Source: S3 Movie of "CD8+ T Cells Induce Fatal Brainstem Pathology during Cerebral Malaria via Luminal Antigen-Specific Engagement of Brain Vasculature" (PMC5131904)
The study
The authors infect mice with the malaria parasite Plasmodium berghei ANKA, which causes a neurological disease, and use two-photon microscopy in living mice, with other methods, to examine what immune cells do at brain blood vessels.

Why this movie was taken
It is part of the description of innate immune cells and parasites in the brain. A LysM-gfp/+ reporter mouse, depleted of neutrophils, was filmed on day 6 after infection, when infected mice have symptoms. Imaging was through a thinned skull window (meninges and superficial neocortex). Green: GFP-expressing cells, labelled monocytes. Red: parasites (the text describes a strain expressing mCherry and OVA). Blue: blood vessels filled with injected Evans blue. Overlapping colours mix. Single panel, a time lapse of a 3D reconstruction. White circles are the authors' annotations. The opening is dimmed under a title card. Printed clock (hrs:min) runs from 00:20 to 01:11; the frame interval is not stated. Scale bar 10 µm.

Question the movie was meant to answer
Where are the monocytes and parasites relative to the vessels and to each other, and how do they behave over time?

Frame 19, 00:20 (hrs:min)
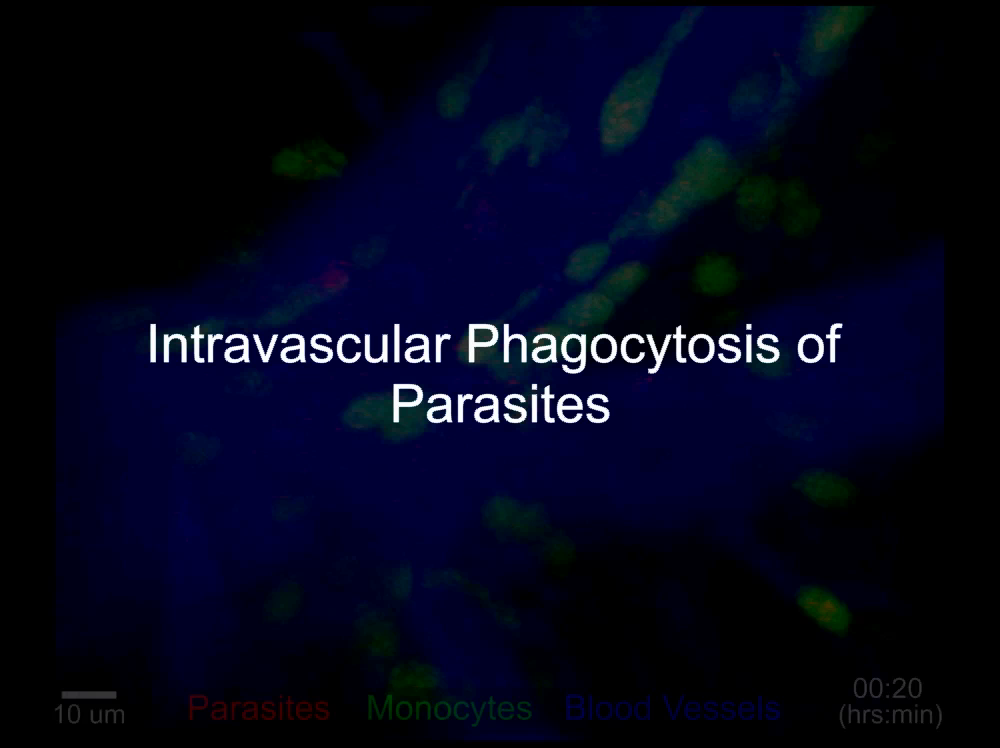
The monocytes in this symptomatic mouse have gathered at a branching vessel on the brain surface, roughly 40 µm or more wide and so probably a venule, the usual site of leukocyte adhesion. Monocytes normally circulate, and inflamed endothelium can capture them through selectins and integrin ligands such as VCAM-1 and ICAM-1. They can then crawl, cross the wall or engulf infected red cells, which carry the parasite at this stage. With neutrophils depleted, LysM-driven GFP should report mainly monocytes and macrophages, including some resident ones. The movie asks where these cells meet parasites and what follows.

Many GFP cells overlap the Evans blue-filled lumen. Several are stretched along the vessel axis with narrow tails, which suggests adhesion with crawling or shear, though one frame cannot show movement. Others sit beyond the dye-filled area, and these could be emigrated monocytes or resident meningeal macrophages. A compact mCherry-positive body, a few micrometres across, touches one end of an elongated monocyte near the vessel margin, and fainter specks overlie other monocytes. The title calls this phagocytosis, but contact, uptake and overlap in depth look alike here, and the specks could be digested parasite, autofluorescence or spectral bleed-through. The dye shows no obvious leak, although the dimmed opening could hide one.

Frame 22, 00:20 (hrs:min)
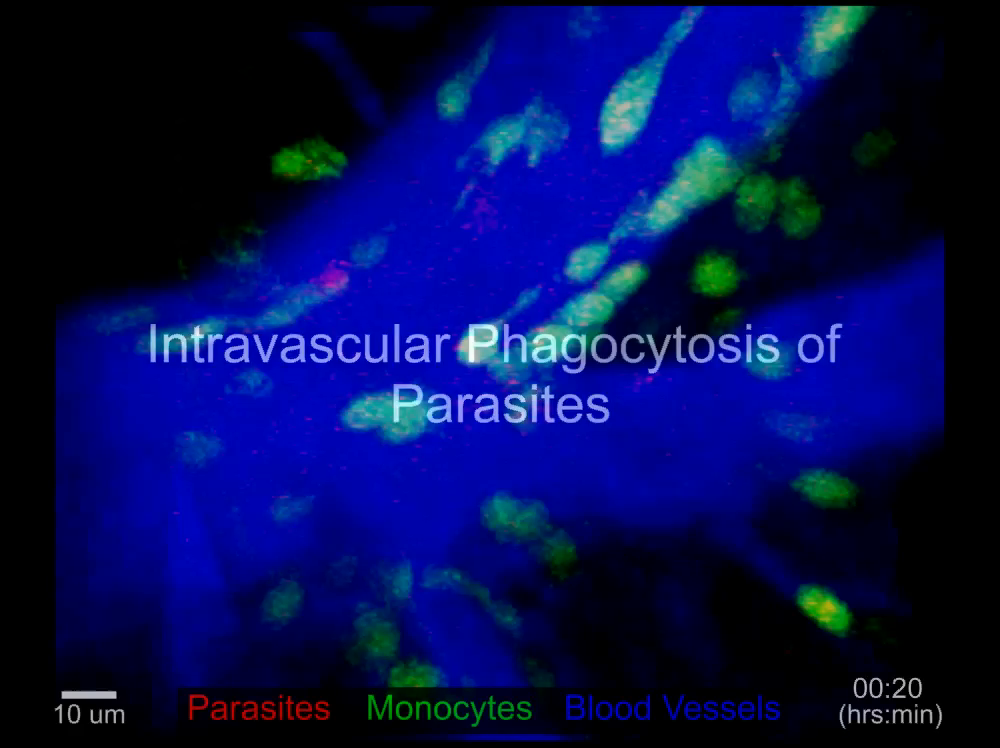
No time has passed on the clock, so no cell has moved or engulfed anything yet; the lifting title card only gives a clearer view of the same moment. Most monocytes overlie the Evans blue-filled lumen, many lined up along one wall of the wide branch, as expected of leukocytes held on inflamed endothelium. In this projection, though, cells above or below the vessel would look the same.

The mCherry-positive body caps the tip of an elongated monocyte, while a fainter, irregular parasite patch lies in the lumen near another monocyte's thin process, with little GFP over it. That patch may be an infected red cell or debris not yet taken up. Short mCherry dashes scattered mostly over the lumen could be infected red cells sweeping past during the scan, or detector noise or dye bleed-through. Evans blue, which binds albumin, still shows no gross leak, though a slight one could be missed.

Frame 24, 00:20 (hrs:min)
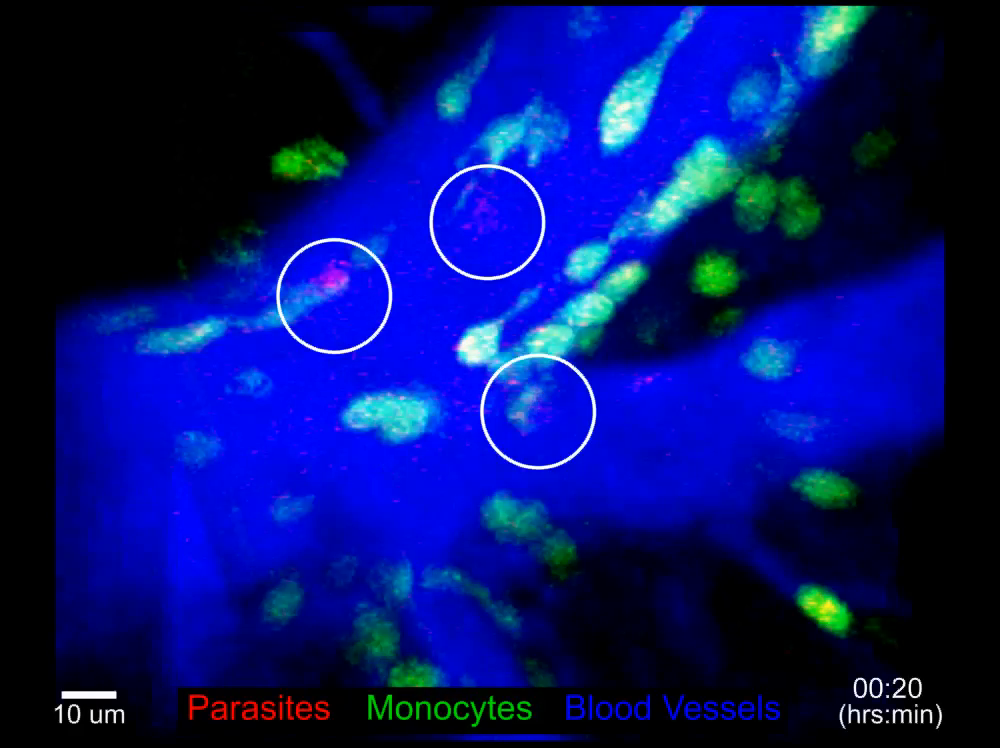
The clock still reads 00:20, so neither monocytes nor parasites have moved. The authors now mark three sites where parasite signal overlies the Evans blue-filled lumen, and these may represent different kinds of encounter. At one, the compact mCherry body, about 5–6 µm across and so close to the size of a mouse red cell, caps an elongated monocyte; this fits a captured infected cell. At the second, the diffuse patch beside a thin monocyte process still lacks clear GFP overlap.

The third site, previously under the title, holds a small, ragged GFP-positive body with mCherry mixed through it, just beyond the row of monocytes at the vessel fork. It could be a monocyte with ingested parasite, a cell fragment, or objects overlapping in depth. Uptake would be supported if mCherry and GFP now travel together, or if parasite signal becomes enclosed by GFP. At full brightness there is no gross leak, but a faint Evans blue haze lies in the tissue between the branches and not beyond the opposite wall; it could be slight leakage or out-of-focus vessel.

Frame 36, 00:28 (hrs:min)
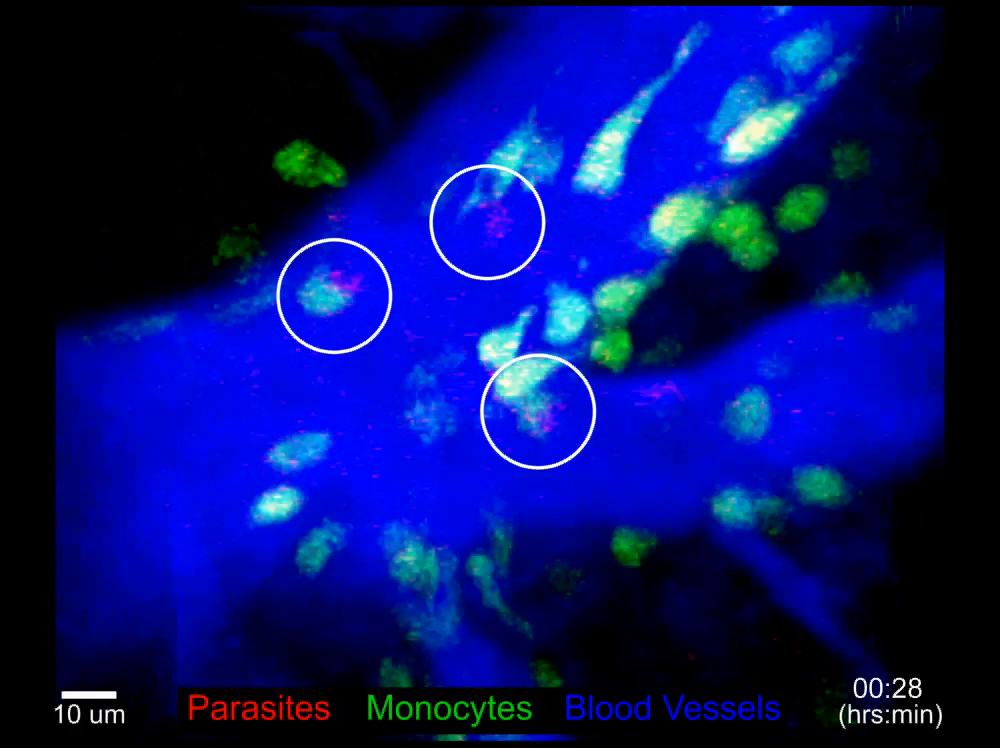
The monocytes are crawling while the parasite material stays put. Along the venule wall, one bright monocyte advances about 20 µm toward the fork in eight minutes, and the teardrop-shaped one moves body first with its tail behind. A few µm per minute fits integrin-based crawling, far slower than flowing blood.

All three marked parasite patches remain in place, so they are held by something, either the endothelium or an arrested cell. The monocyte at the compact patch has pulled in its long body and rounded up beside the mCherry, as if stopped by contact; the parasite signal stays at its edge, so engulfment is not yet shown. At the fork, bright monocytes have moved against the mixed GFP-mCherry body. An unmarked patch in the side branch also persists with little GFP, so it is not a passing red cell.

Several GFP cells between the branches change position, making recruited, emigrated monocytes more likely there than sessile macrophages.

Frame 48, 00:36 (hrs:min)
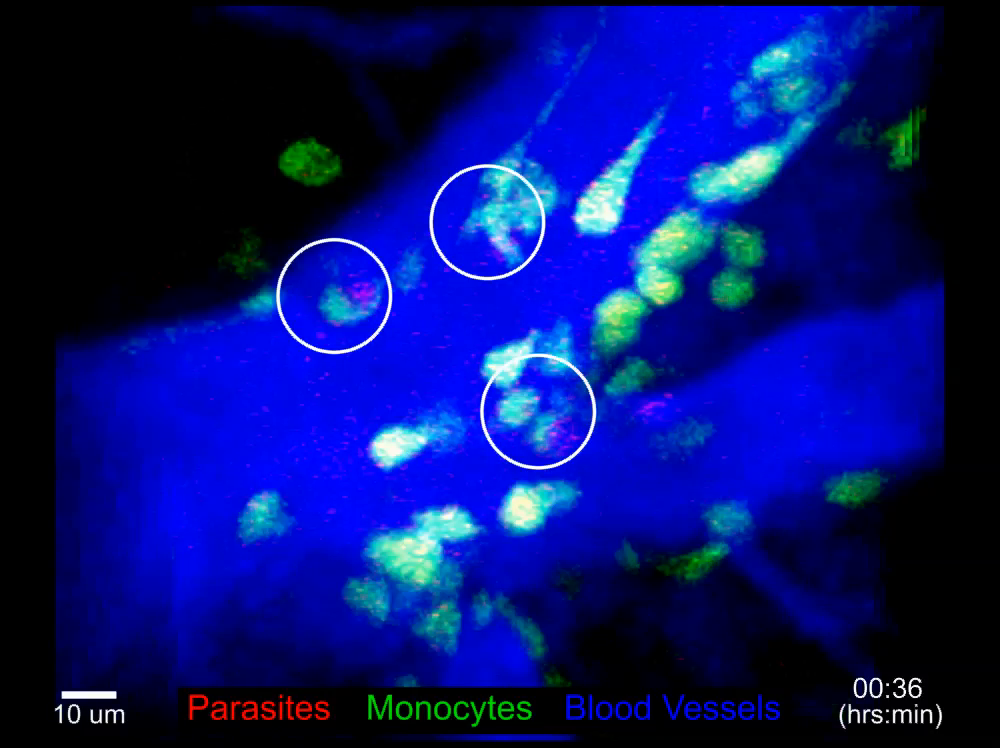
Monocytes now engage the parasite material more closely, and engulfment becomes a possibility. The upper patch had almost no GFP at 00:28; by 00:31–00:32 a monocyte from the fork side has reached over it, branched cells have converged there, and by 00:36 the mCherry is a compact streak over bright GFP, about 5 µm from its start. Uptake or a cell simply lying over the patch would look alike. The monocyte at the compact patch curves around the mCherry as an open crescent, as a phagocytic cup would; their small shared shift matches drift of the vessel and is not evidence of capture.

Not every contact leads to capture. A bright monocyte lingers beside the mixed GFP-mCherry body, then crawls on across the fork, leaving it behind. The side-branch patch persists uncovered despite a faint monocyte nearby.

Other monocytes cluster at the opposite wall, and one between the branches appears to join the wall row, so the gathering is still changing. The compact patch has dimmed somewhat, but so has a GFP cell just beyond the nearby wall, so digestion is not shown.

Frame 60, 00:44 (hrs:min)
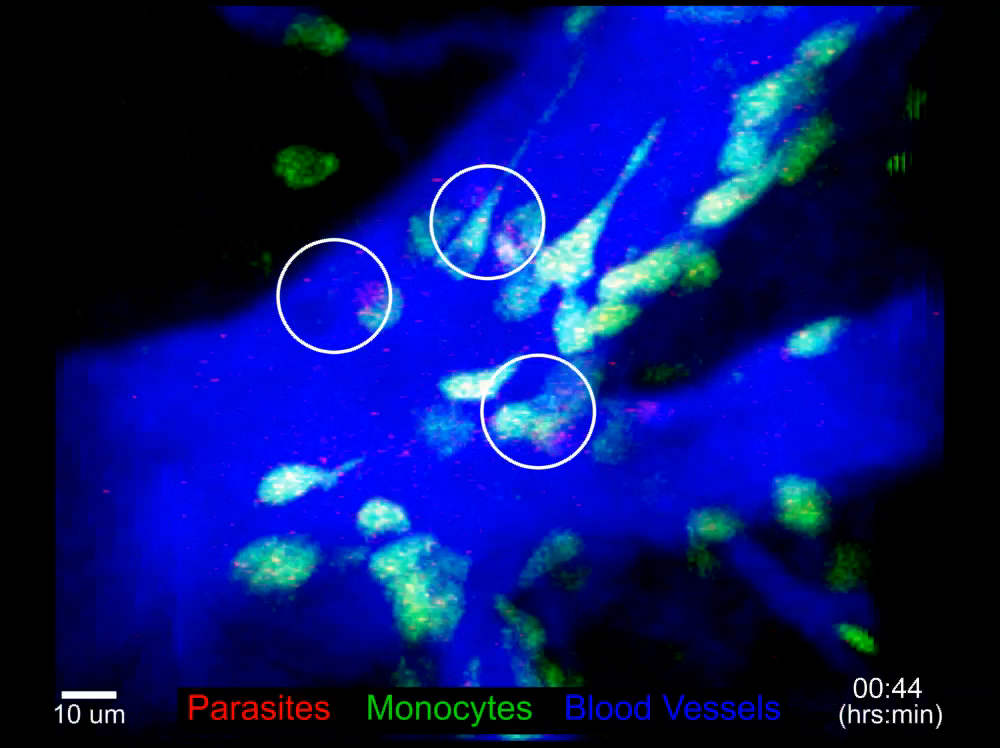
The monocytes are patrolling unevenly, stopping at parasite material while neighbours crawl past or come and go. One tailed monocyte travels about 20 µm over the venule, quickly at first and then slowing. The teardrop-shaped cell advances its body while its tail end hardly moves, as if anchored. Another disappears from over the lumen between 00:36 and 00:37, and a new one appears at the side branch's edge between 00:43 and 00:44, too abrupt for crawling and so probably release into and capture from flow.

Parasite material arrives as abruptly: at 00:43 a diffuse mCherry patch with little GFP appears beside the long-tailed monocyte near the upper site, and it lies about 9 µm away a minute later. It may be a captured infected red cell, or cargo of a weakly labelled phagocyte.

At the upper site the clustered cells separate, and the original mCherry stays with one rounded monocyte, strengthening the case for uptake. At the compact site the mCherry overlies the monocyte from about 00:38 to 00:43, but the cell then slides several µm and the parasite ends at its other edge, so this was not yet stable enclosure. The mixed body and side-branch patch persist.

A GFP cell across the venule barely moves, more like a resident macrophage.

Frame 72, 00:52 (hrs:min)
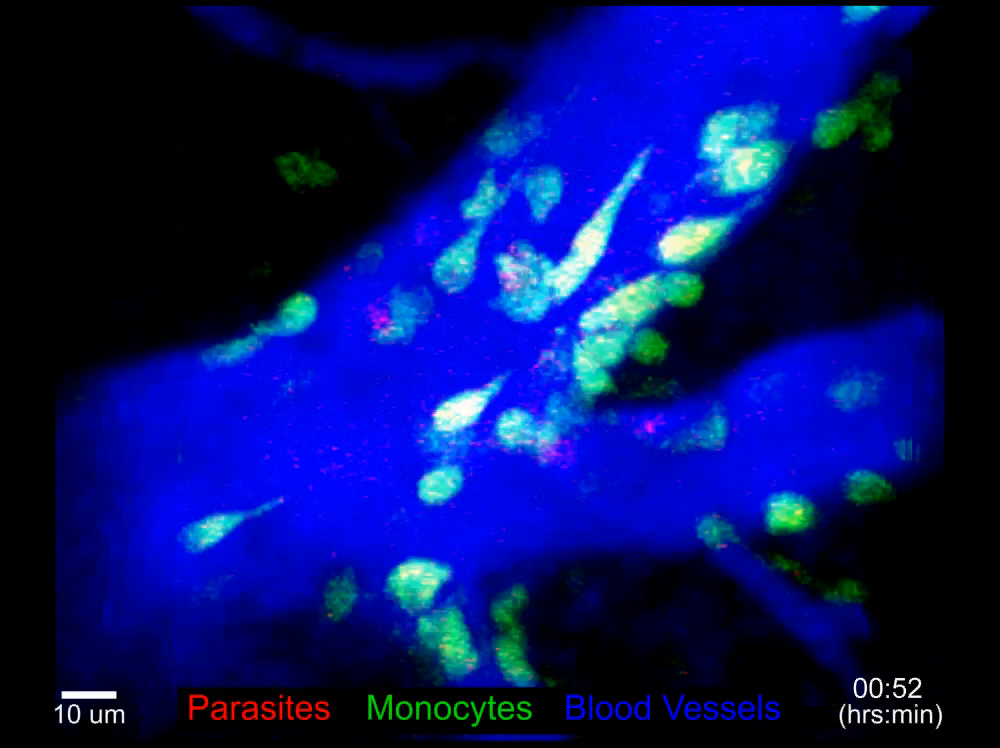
The monocytes keep surveying the vessel wall, but meeting parasite material does not commit them to taking it up. In the side branch, a faint monocyte sits beside the mCherry patch until about 00:50, then crawls past within two minutes and leaves it behind. The patch keeps its place on the vessel, probably held on endothelium or inside an unlabelled cell.

The upper site is now the strongest case for uptake: mCherry lies within the outline of a rounded monocyte, with GFP on every side, while neighbouring cells rearrange. At the compact site the parasite still sits in an open crescent at a monocyte's edge, while other monocytes crawl along the nearby wall. The patch that arrived at 00:43 has almost stopped between that wall and the long-tailed monocyte, still without GFP. The mixed body persists, its mCherry on the rim of the GFP.

The vessel itself has drifted about 8 µm since the start, and a GFP cell beyond its wall has faded strongly, so the imaged depth has probably shifted too; changes in mCherry brightness cannot yet be read as digestion.

The lower tailed monocyte crawls about 15 µm, tail trailing. Another vanishes from the side branch within about a minute, probably released into flow.

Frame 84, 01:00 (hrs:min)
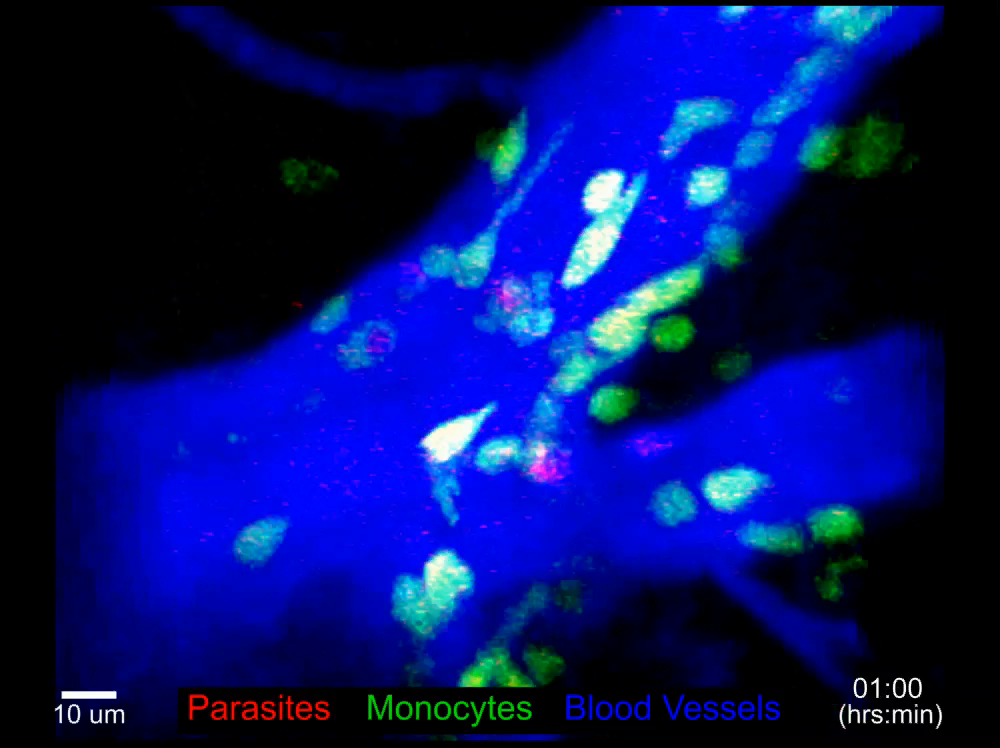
Two monocytes now appear to hold parasite material inside their outlines. At the compact site the monocyte has shifted around the parasite, and by 00:59–01:00 the mCherry fills a gap in its GFP, with a thin GFP rim around it. That is how an ingested body displacing cytoplasm should look, though a deep cup seen face-on would look the same. At the upper site neighbouring cells loosen, but the mCherry remains surrounded by the GFP of a dim rounded monocyte. The mixed body keeps GFP on one side of its mCherry, which has become clearly brighter. The side-branch patch stays uncovered as its former neighbour crawls farther away. The patch that arrived at 00:43 is met by a GFP cell near the wall at 00:56–00:59, but again lies largely outside bright GFP by 01:00.

Monocyte traffic continues around them. The lower tailed monocyte is gone by 00:56, with a rounder neighbour, probably released into flow; another then crawls about 20 µm from the fork toward that area. At the end of the wall row, one monocyte loses its overlap with Evans blue between 00:53 and 00:56 and settles between the branches, a candidate for emigration, though it may already have been outside the lumen. Below the side branch, a GFP cell beyond the dye alternately rounds and stretches, as amoeboid tissue crawling would predict.

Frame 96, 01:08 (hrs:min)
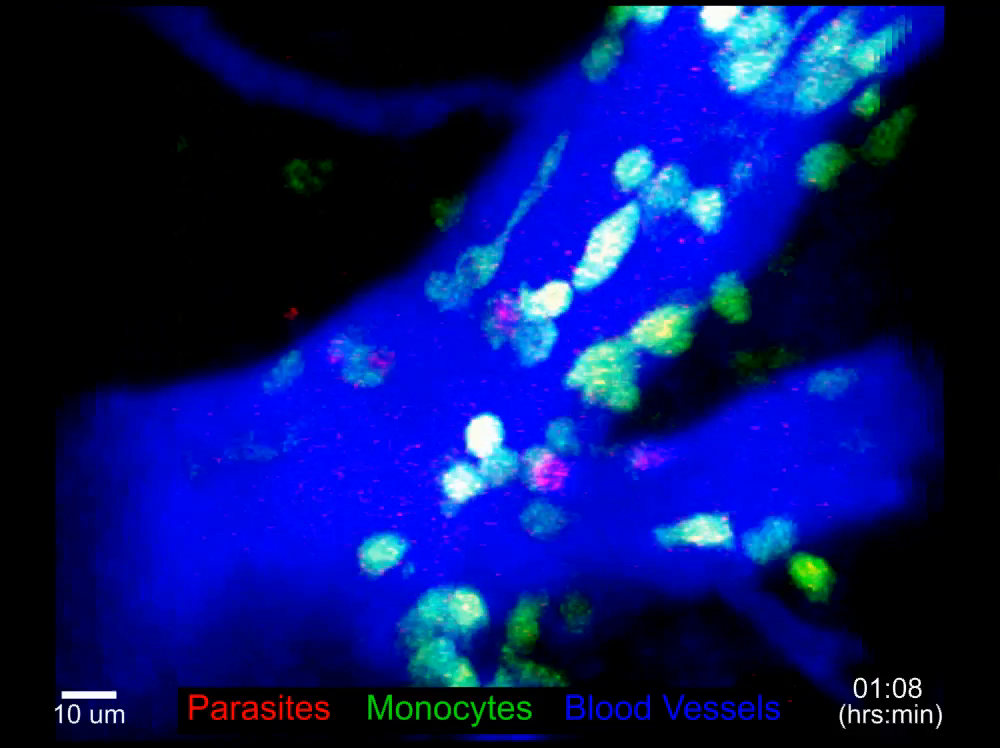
Two monocytes continue to hold mCherry within their GFP while others sample the inflamed wall, some only briefly. At the upper site the parasite now sits in a hollow in a dim, rounded monocyte, with a brighter GFP rim on all sides; at the compact site the hollow is still visible around 01:04, though its rim is thin or open on one side by 01:08. Both look like ingested bodies or deep cups. The mixed body's mCherry has brightened several-fold with GFP capping one side, while the compact mCherry has weakened; the imaged depth has shifted, so neither change shows growth or digestion.

The patch that arrived at 00:43 now moves almost 20 µm along the wall, crossing a GFP cell at 01:04 and passing the compact site, which leaves mCherry on both sides of that site's monocyte. About 2–3 µm per minute suggests that a weakly labelled phagocyte carries it. The side-branch patch stays bare.

Bright cells appear near the left wall at 01:03 and the side branch's upper edge at 01:05, and each is gone within about a minute, which fits transient adhesion in flow. A faint monocyte travels about 25 µm from the side branch toward the fork, and a bright one slides past its spindle-shaped neighbour and stops against the cell holding the upper patch.

Wall-row monocytes round up and shift toward the fork. More cells crowd the venule's upper end.

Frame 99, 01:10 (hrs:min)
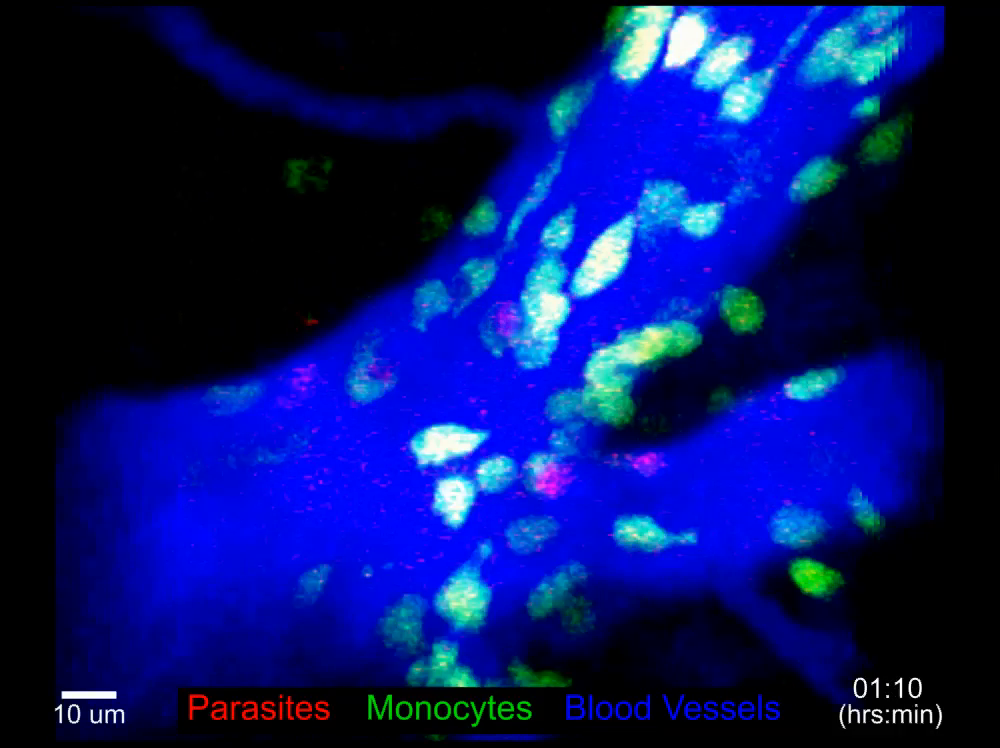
Monocytes are still crawling, and one parasite patch keeps moving with them. The dim mCherry patch beyond the compact site moves about 9 µm farther along the wall in two minutes, while that site's monocyte and its own mCherry hardly shift. A faint monocyte just ahead moves the same way at a similar pace. Freely flowing red cells would be gone, so a crawling phagocyte probably carries the patch. It has little GFP of its own, so the carrier could be the faint cell's trailing part or another weakly labelled cell.

In the side branch, a bright monocyte advances about 10 µm toward the fork and draws out a tail. At the upper site, more bright monocytes line up against the dim, rounded cell whose GFP still rims the mCherry, so they add company rather than replace it. The mixed body keeps a bright mCherry mass with GFP along one side, and the side-branch patch persists uncovered.

The cell ending the wall row gains, then loses, Evans blue overlap within two minutes, so loss of overlap is weak evidence for emigration.

